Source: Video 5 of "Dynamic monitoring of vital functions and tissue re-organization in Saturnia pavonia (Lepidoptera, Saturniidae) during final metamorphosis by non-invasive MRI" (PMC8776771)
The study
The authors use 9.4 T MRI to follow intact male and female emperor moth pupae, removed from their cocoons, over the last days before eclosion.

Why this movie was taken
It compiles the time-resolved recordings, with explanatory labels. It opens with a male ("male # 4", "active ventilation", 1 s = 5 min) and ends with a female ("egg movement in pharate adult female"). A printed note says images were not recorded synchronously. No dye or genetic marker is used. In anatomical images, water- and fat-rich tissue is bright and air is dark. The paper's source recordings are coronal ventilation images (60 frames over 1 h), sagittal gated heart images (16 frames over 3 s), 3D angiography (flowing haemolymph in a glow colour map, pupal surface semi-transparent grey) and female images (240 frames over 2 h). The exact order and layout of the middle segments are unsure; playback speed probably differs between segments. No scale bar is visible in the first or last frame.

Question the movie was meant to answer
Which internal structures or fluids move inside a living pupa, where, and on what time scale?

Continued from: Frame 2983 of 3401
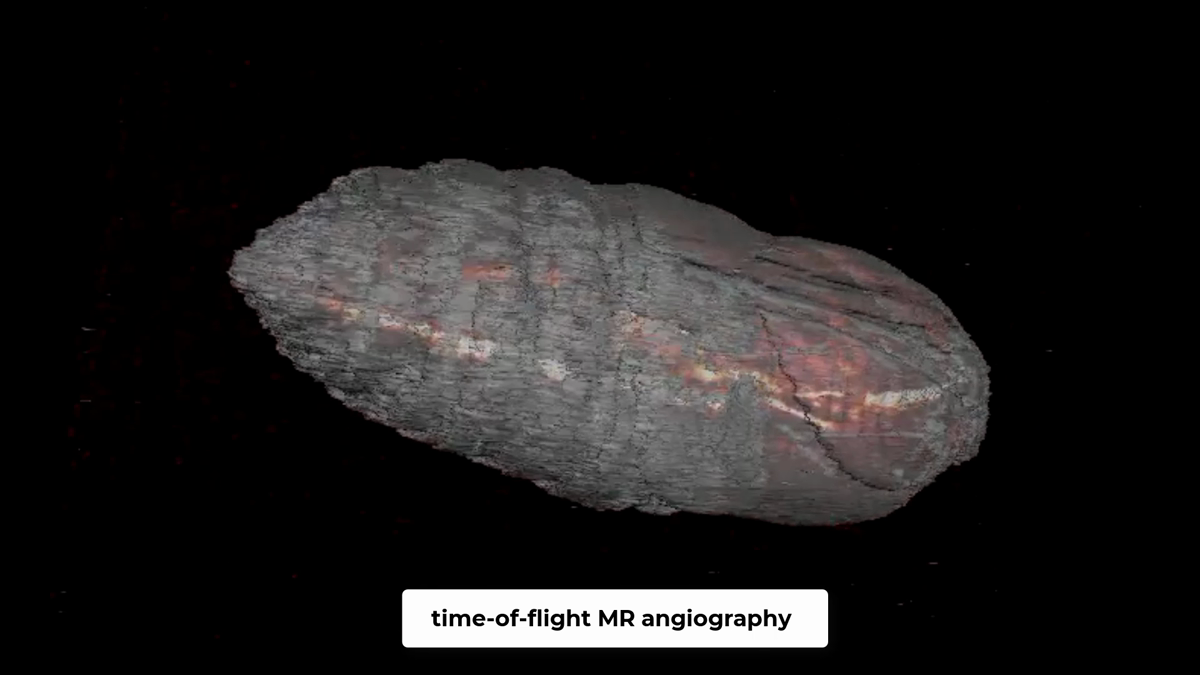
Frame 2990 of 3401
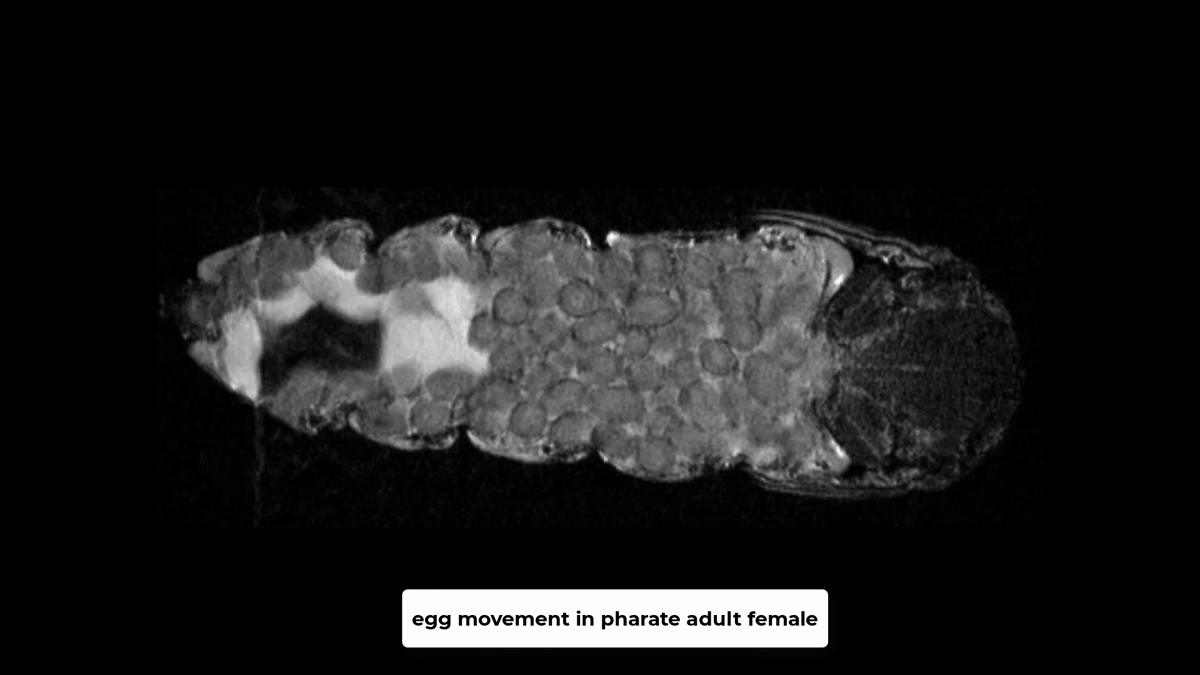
The recording switches to a different animal: a pharate female whose abdomen is already packed with eggs. In this lengthwise section, dozens of rounded eggs fill the space from the thorax to the rear compartment and line that compartment's sides. Their thin dark rims are probably eggshell (chorion), and the differing profile sizes partly reflect where the slice cuts each egg. Emperor moths do not feed as adults, so a female builds her eggs from larval reserves and can emerge ready to mate and lay.

The eggs occupy much of the space that air sacs filled in the males; no comparably large sac appears in this plane, though others may hold some. Dark flight muscle probably fills the thorax. The bright rear compartment, probably fluid-filled hindgut as in the males, is indented by eggs, so it seems soft. Its dark core may be a second fluid, but a line extending beyond the body meets its tailward edge, so imaging may shape that border.

Despite the label, no egg movement is visible yet.

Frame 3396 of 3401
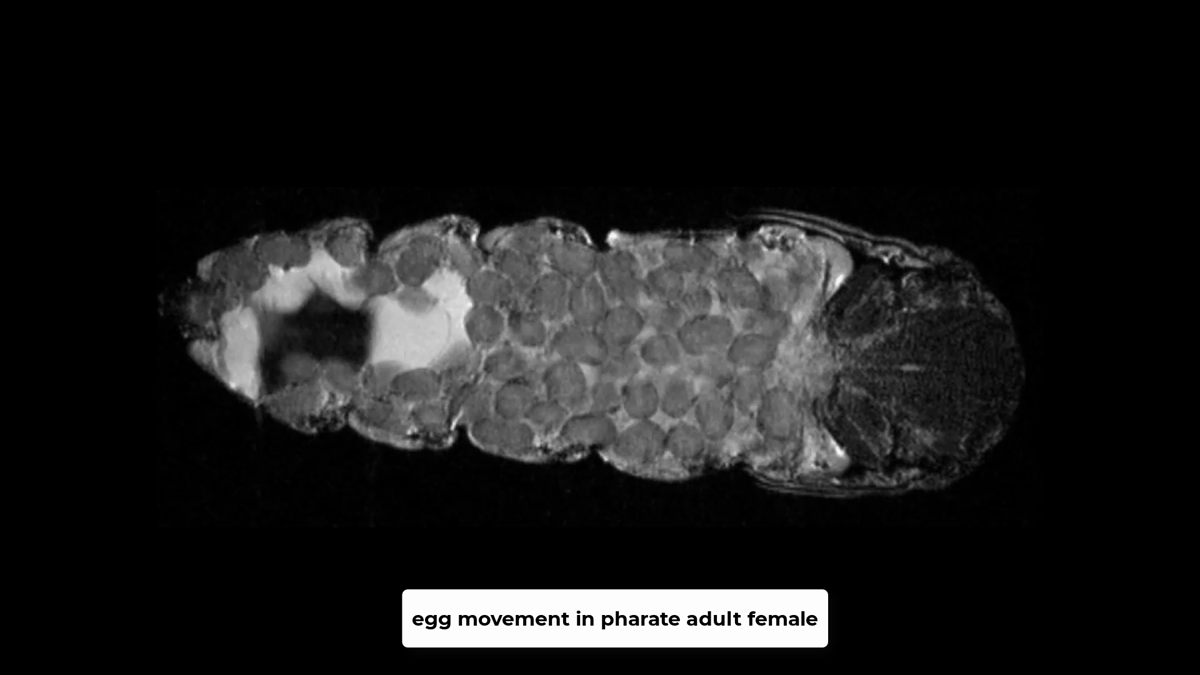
The female's eggs prove mobile: they shift and reshuffle throughout the abdomen while the segmented body outline and flight muscle stay put. The movement comes in bouts: a minute or two of marked displacement, a dozen times in a little over an hour and a half of recording and roughly every eight minutes, with only slight shifts between. Profiles enlarge, shrink or vanish as eggs slide through the slice, and summed over the whole period there is no appreciable drift along the body, well under one egg's width. This is rearrangement, not laying.

Moth eggs sit in long, muscular ovarioles bathed in haemolymph. Bouts this far apart resemble the males' ventilatory strokes, so abdominal strokes probably jostle these chains passively, though contractions of the ovariole walls could contribute. The bright compartment changes its front and flanks as eggs press in and withdraw, confirming that it is soft. Grainy tissue next to the thorax is intermittently exposed, as it is now, when fewer eggs fill that space.

The dark core's tailward edge stays nearly fixed, while its forward edge wanders by up to most of an egg's width around a faint line that continues outside the body. Imaging may therefore shape this border, but a settled second fluid, as in hornworm rectal sacs [PMC4900654], remains possible.

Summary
The pharate moth works as a soft, fluid-filled body inside a stiff pupal case. Abdominal muscles, whose contraction is labelled but not directly seen, probably raise haemolymph pressure and drive gut and fat body against thin-walled air sacs. Male 4 compressed and refilled his paired sacs in bouts mostly some ten to fifteen minutes apart (frames 1–595). Male 2 compressed his hindmost sacs five times an hour, each for three or four minutes, and in every full bout his thoracic tracheae widened, suggesting that air or haemolymph moved between body regions (559–about 1255). Male 5 shuttled his gut, probably the hindgut's rectal sac, back and forth about three times an hour, stirring its layered contents, while his large front sacs stayed open (about 1260–2150). The dorsal heart sent a wave of haemolymph signal from tail toward head at a printed 20 beats per minute, about 3 s each (2157–2570), and angiography mapped the heart, a looped aorta and a ventral stream (2577–2983). The female's eggs rearranged in bouts roughly every eight minutes without net drift, over about an hour and a half of source recording (2990–3396). Most clips loop, and planes were recorded separately.

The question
The movie answers well for what moves and where, and for slow rhythms, but less well for fast strokes. Air sacs at the front of the abdomen (43, 547), or farther back in male 2 (743, 1240), compress for minutes at intervals of about ten minutes. Thoracic tracheae dilate alongside them in male 2 (596, 743, 1261). Gut moves lengthwise over minutes (1408–2150). Haemolymph signal travels headward along the dorsal heart within seconds (2570), and flow extends into the thorax and ventrally (2983). Eggs shift throughout the female's abdomen (2990–3396). Scans about a minute apart (half a minute in the female) probably average faster strokes, gated heart images hide single beats and any heartbeat reversal, and unsynchronised planes prevent exact sequencing. Airflow, spiracle opening and the direction of the ventral stream are not shown.

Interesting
Male 2's tracheae widen in all five full sac compressions of the hour (743, 1240, 1261), but his one partial filling has little effect, and they narrow before the sacs finish reopening (813). A pressure threshold might separate local stirring from transfer of air to flight muscle. Confidence is moderate for the coupling and low for a threshold, since only one partial case exists and tissue may shift through the slice. Faster simultaneous imaging of both regions, with pressure recording, would test this.

Male 5's pale-dark gut boundary is flat and sharp on withdrawal and mostly blurs on advance (1408–1737). Ventilation could be mixing two layered fluids; in hornworm pupae the rectal sac holds a settled precipitate and a clear fluid [PMC4900654]. Confidence is moderate for male 5, but lower for the female's dark core (3396), whose borders may be partly an imaging effect. Turning the pupa and sampling gut contents would separate these.

The female's eggs fill space that large air sacs occupy in males (596, 3396), yet they move in bouts spaced much like the males' compressions. Females may ventilate on the same rhythm with strokes jostling the ovarioles. Confidence is low from one plane and one female. Whole-body air-volume scans of both sexes, with respirometry, would test it.

